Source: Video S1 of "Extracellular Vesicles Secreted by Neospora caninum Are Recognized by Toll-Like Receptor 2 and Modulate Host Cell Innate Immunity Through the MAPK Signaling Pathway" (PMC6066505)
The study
The authors collect medium in which N. caninum tachyzoites (strain Nc-1, grown in VERO cells and then freed from them) were kept for 24 h in exosome-depleted medium. They purify a vesicle fraction by stepwise centrifugation, 0.22 µm filtration and ultracentrifugation at 100,000 × g, characterise it, and test how mouse bone marrow-derived macrophages respond to it.

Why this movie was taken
It is part of the physical description of the purified fraction, alongside electron microscopy. It is a nanoparticle tracking recording made on a ZetaView PMX 110 instrument. There are no cells in view and no fluorescent label is mentioned; in this method, particles suspended in liquid appear as bright spots of scattered light on a dark field, and their movement is used to estimate size. Single panel, 640 by 480 pixels. No clock or scale bar is visible, and the frame interval is not given. The file has 1980 frames but only about 6 distinct images, so many frames repeat.

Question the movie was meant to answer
What are the size distribution and concentration of the particles in the preparation?

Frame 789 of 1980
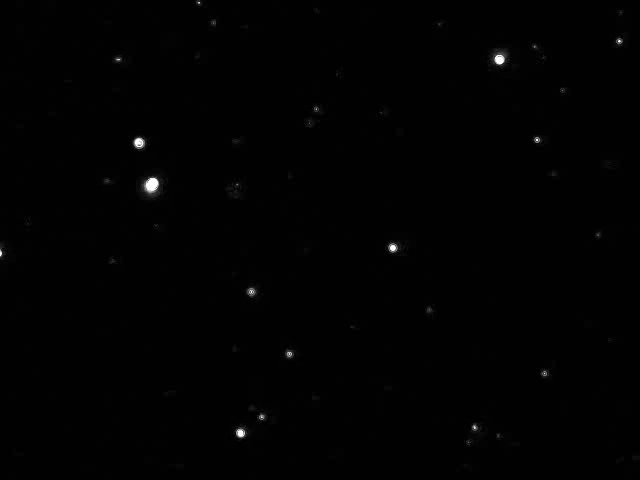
The suspended particles here are probably mostly extracellular vesicles shed by Neospora tachyzoites during 24 h outside host cells. In other eukaryotes, such vesicles are lipid-bilayer sacs carrying protein and RNA, released when multivesicular endosomes fuse with the plasma membrane or when that membrane buds outward; in this parasite they could deliver cargo to macrophages. Scattered light cannot reveal the route of release, or distinguish parasite vesicles from VERO carry-over, protein aggregates or membrane fragments.

Once purified, the vesicles have no means of propulsion. Colliding water molecules jostle them, and smaller ones diffuse faster, so tracking each one's displacement gives a hydrodynamic diameter, while counting them in a known volume gives concentration.

In this frame the preparation is dilute and mostly dispersed: particles lie well apart, with a few close pairs that could be loose clusters or chance overlaps in depth. A handful scatter intensely among dozens of faint ones, which suggests mixed sizes, since scattering rises very steeply with diameter. The brightest may be large vesicles or aggregates formed after the 0.22 µm filtration, but position in the light sheet and focus also alter brightness, and spot width is not vesicle width. One still frame cannot show diffusion.

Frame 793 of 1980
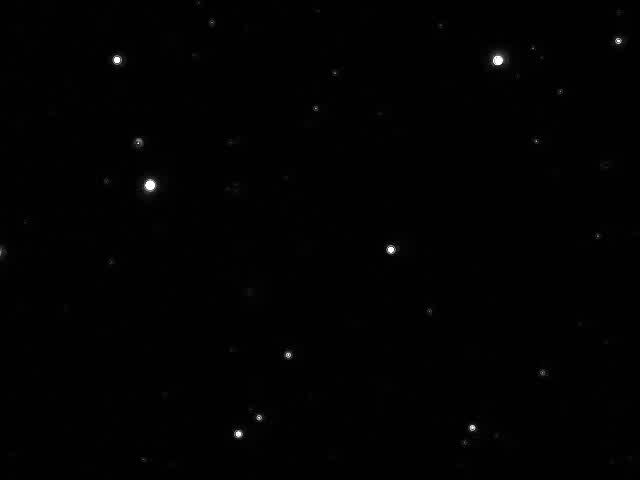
The suspended particles are now seen moving: nearly all drift together in one direction, and each adds its own small random step. The liquid is probably carrying them by slow convection or residual flow in the chamber, and not evenly, because bright particles in the lower part of the field already shift about twice as far as those near the top. The differences left after subtracting that drift are mostly the Brownian part, which carries the size information. Several faint particles stray further from the common shift than their bright neighbours do, as expected if they are smaller, but faint spots are also located less precisely and one step sizes none of them.

Particles also change brightness without changing neighbours: one near the upper left brightens about fivefold, the one below it dims nearly fourfold, and another almost fades out. Brownian steps should be as small in depth as they are sideways, and the first two hardly moved sideways, so diffusion through the light sheet alone is an uneasy explanation. Irregular particles tumbling in the laser, or interference within their scattered light, would flicker this way; the one that fades out could instead be leaving focus. Vesicle growth or rupture need not be invoked. In one close pair a member fades while its partner persists, which cannot by itself tell chance overlap from a loose tether. Compression may also erase the faintest particles.

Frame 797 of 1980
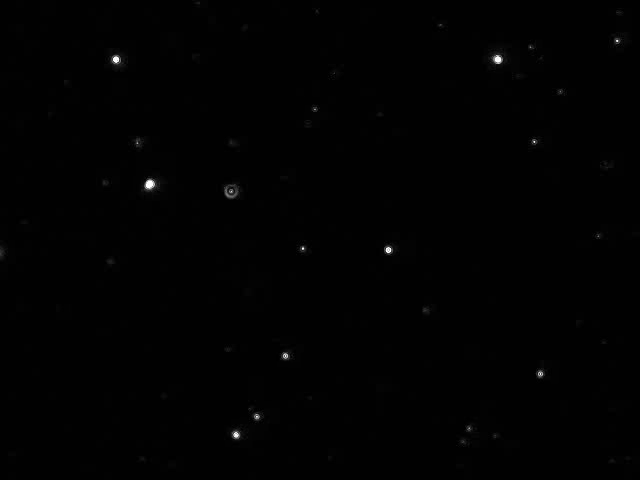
The vesicle-sized particles keep drifting together in the same direction while diffusing individually and flickering. The drift is again uneven: bright particles in the lower half move roughly twice as far as those near the top, which probably reflects slow convection or shear, so a single drift correction may not suit all of them. A faint particle at the right edge even steps against the flow, as random Brownian kicks allow.

One particle shines near the centre where only a barely detectable patch lay at the first frame and nothing at the second. It was therefore probably already present and scattering too weakly to see, rather than a new arrival from another depth. Another, to its upper left, brightens into a ring where only faint patches lay. That ring is most likely defocused scattered light, not a vesicle's membrane. One lower-right particle dims to about a quarter without vanishing. Such flicker breaks tracks and shifts instantaneous counts, so concentration needs averaging over many images; nothing here shows fusion or rupture.

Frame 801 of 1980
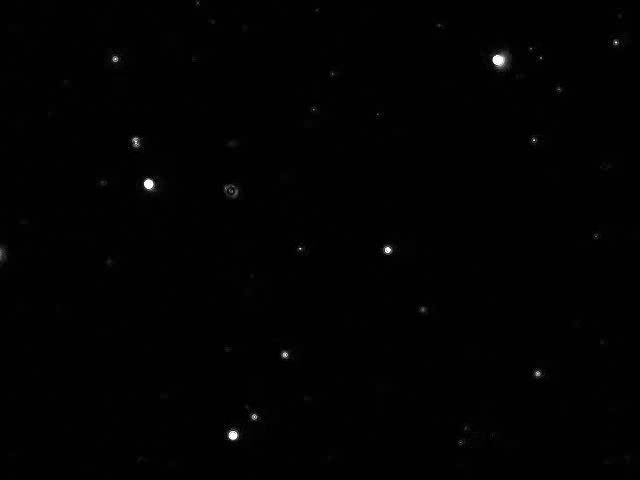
The suspended particles still drift together in the same direction, but much of this interval's change is brightness rather than position. The strong scatterer at the upper left dims to less than half while moving very little, whereas the brightest one at the upper right doubles into a saturated spot with a lopsided halo toward one side. Neighbours change in opposite senses, so a laser or camera fluctuation common to all is not the cause, and particles probably do not change size this fast. Their small sideways steps also make a large step in depth unlikely. Orientation is a better candidate: an irregular cluster or non-spherical particle sends different amounts of light to the camera as it tumbles. Brightness in any one image is therefore a poor guide to vesicle size, and displacement must supply it.

The drift remains faster in the lower field. One bright particle there barely moves while others below it travel several times as far, which an individual Brownian step against the flow can explain without changing the overall pattern.

A particle at the left brightens into a two-lobed spot. It could be a vesicle pair, an irregular aggregate or a defocus pattern; only prolonged joint movement would support attachment. In the lower-right group, two members dim further, again interrupting usable tracks.

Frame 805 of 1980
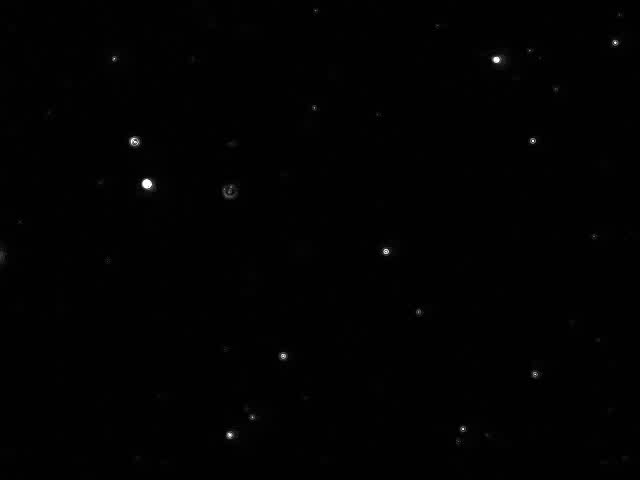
The vesicle-sized particles keep drifting the same way on a slow flow, while random collisions with water molecules spread their individual steps. Position in the field sets much of each step: bright particles low in the field move two to three times as far as most bright ones near the top. Against that background some fainter particles move further than their neighbours and one steps slightly against the flow, which fits faster diffusion of smaller particles.

The brightness changes look reversible. The strongest scatterer falls to well under half its saturated signal, and a member of the small cluster that had been fading sharpens about fourfold while its neighbour weakens. Rises and falls within a few frames, with so little sideways movement, fit tumbling of irregular particles or interference in their scattered light better than slow diffusion in depth, growth or breakdown.

The two-lobed particle now appears as one compact, ring-like spot, which weakens the reading of a steady vesicle pair seen side by side; a turning aggregate or a focus effect would each allow it. Several weak scatterers, including one near the bright central particle and some near the top, drop below detection. They may still be in place but scattering too weakly at this moment, so a single image can undercount the weakest particles.

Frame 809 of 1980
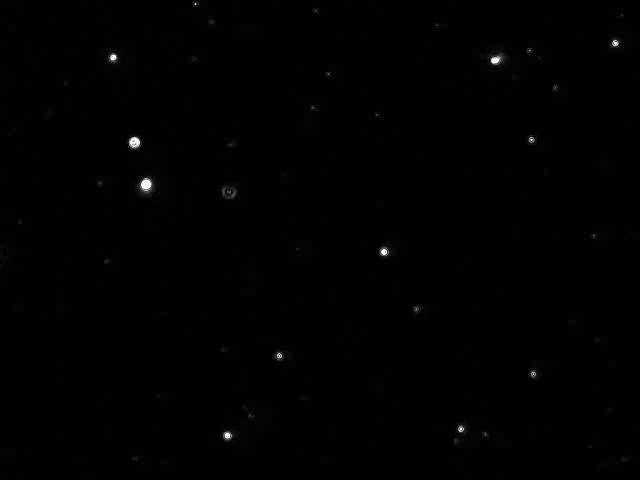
Several weak scatterers near the top become visible again on the paths they were following two steps ago, after dropping out in the last interval, and the one near the centre returns faintly. They are therefore the same particles flickering across the detection threshold, not new arrivals diffusing into the sheet. Momentary disappearance alone need not mean that small vesicles are lost, though a tracker may break one particle into several short tracks; the lasting bias is against particles too weak to detect even at their brightest.

The strong scatterer at the upper left, which had dimmed over the last two steps, brightens nearly fivefold while moving only with the drift, again without growth or breakdown. The brightest particle at the upper right becomes clearly elongated while the bright central particle stays round, so a distortion shared by the whole image is unlikely. Its halo, which reached toward the lower right two steps ago, now reaches toward the upper right. That change fits a lopsided aggregate turning over, although an overlapping neighbour remains possible.

The common drift continues, and lower particles again outrun most upper ones, by about three to one in this step, as uneven flow would produce.

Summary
The suspended particles, probably mainly extracellular vesicles from *N. caninum* tachyzoites, have no propulsion. Water collisions make each diffuse, smaller ones faster, while slow flow carries them all. With no clock or frame interval, only frame numbers give time. The whole file shows eleven different fields of 180 frames, each in three bursts of 60, rather than a few repeated images; frames 789–809 lie inside the second burst of the fifth field. At 789 a few strong scatterers lie among dozens of weak ones, well dispersed. By 793 nearly all have shifted in one direction, and this continues to 809, with lower particles travelling about two to three times as far as upper ones. Lower particles also outrun upper ones in every other field, and the drift weakens toward the end of the file, so uneven, slowly settling flow is well supported.

Particles also flicker. The upper-left scatterer brightens at 793, dims through 801–805 and recovers at 809. A central particle shines at 797, is lost at 805 and returns faintly at 809; it had also been visible at 781, so it did not newly arrive. Another, bright at 789, nearly vanishes by 793 and stays dim, so it may have left focus. No growth, fusion or rupture is demonstrated.

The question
The movie answers this only partly. It shows a dilute suspension with a very wide range of scattering strength, and displacements from which size can be calculated. Across the file, particles that are brighter over a whole burst tend to diffuse less, as a real size range predicts, although the relation is loose and brightness in one image cannot rank particles. Most flicker is probably not depth movement: it is largely uncorrelated after four frames, and the faster diffusers flicker less. Tumbling irregular particles or optical interference fit better. No diameters follow, because scale, frame interval, temperature and viscosity are missing and uneven drift must be subtracted. About 60 particles are detectable per image in 789–809, but concentration needs the illuminated volume, dilution and detection threshold. Large particles can mask small ones, and vesicles below about 60 nm are generally missed by this method (PMC11080698). Vesicle identity remains untested.

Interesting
First, a bright minority persists. It could be large vesicles or aggregates formed after filtration; moderate confidence that these are larger, because they also move less, low on which they are. One star-shaped scatterer in frames 541–717 outshines everything else and is probably an aggregate or debris. Cryo-electron microscopy, refiltration and repeat tracking could separate these, with detergent testing whether membranes hold the particles together.

Second, three neighbours at the lower right stay together from 789 to 809 and still do at 897, but the line joining two of them swings round by roughly thirty degrees. They are therefore not holding one fixed orientation; a loose tether or a turning cluster is possible, but shared flow with independent diffusion explains this too; low confidence. Further dilution should separate chance neighbours.

Third, the brightest upper-right particle alternates between round and elongated, and its lopsided halo points different ways from 781 to 837, while the bright central particle stays round. A tumbling aggregate is the best reading; moderate confidence, since overlapping particles could imitate it. Faster recording could follow the rotation. Labelling a parasite surface protein and a VERO protein would test whether such particles mix vesicles of both origins.

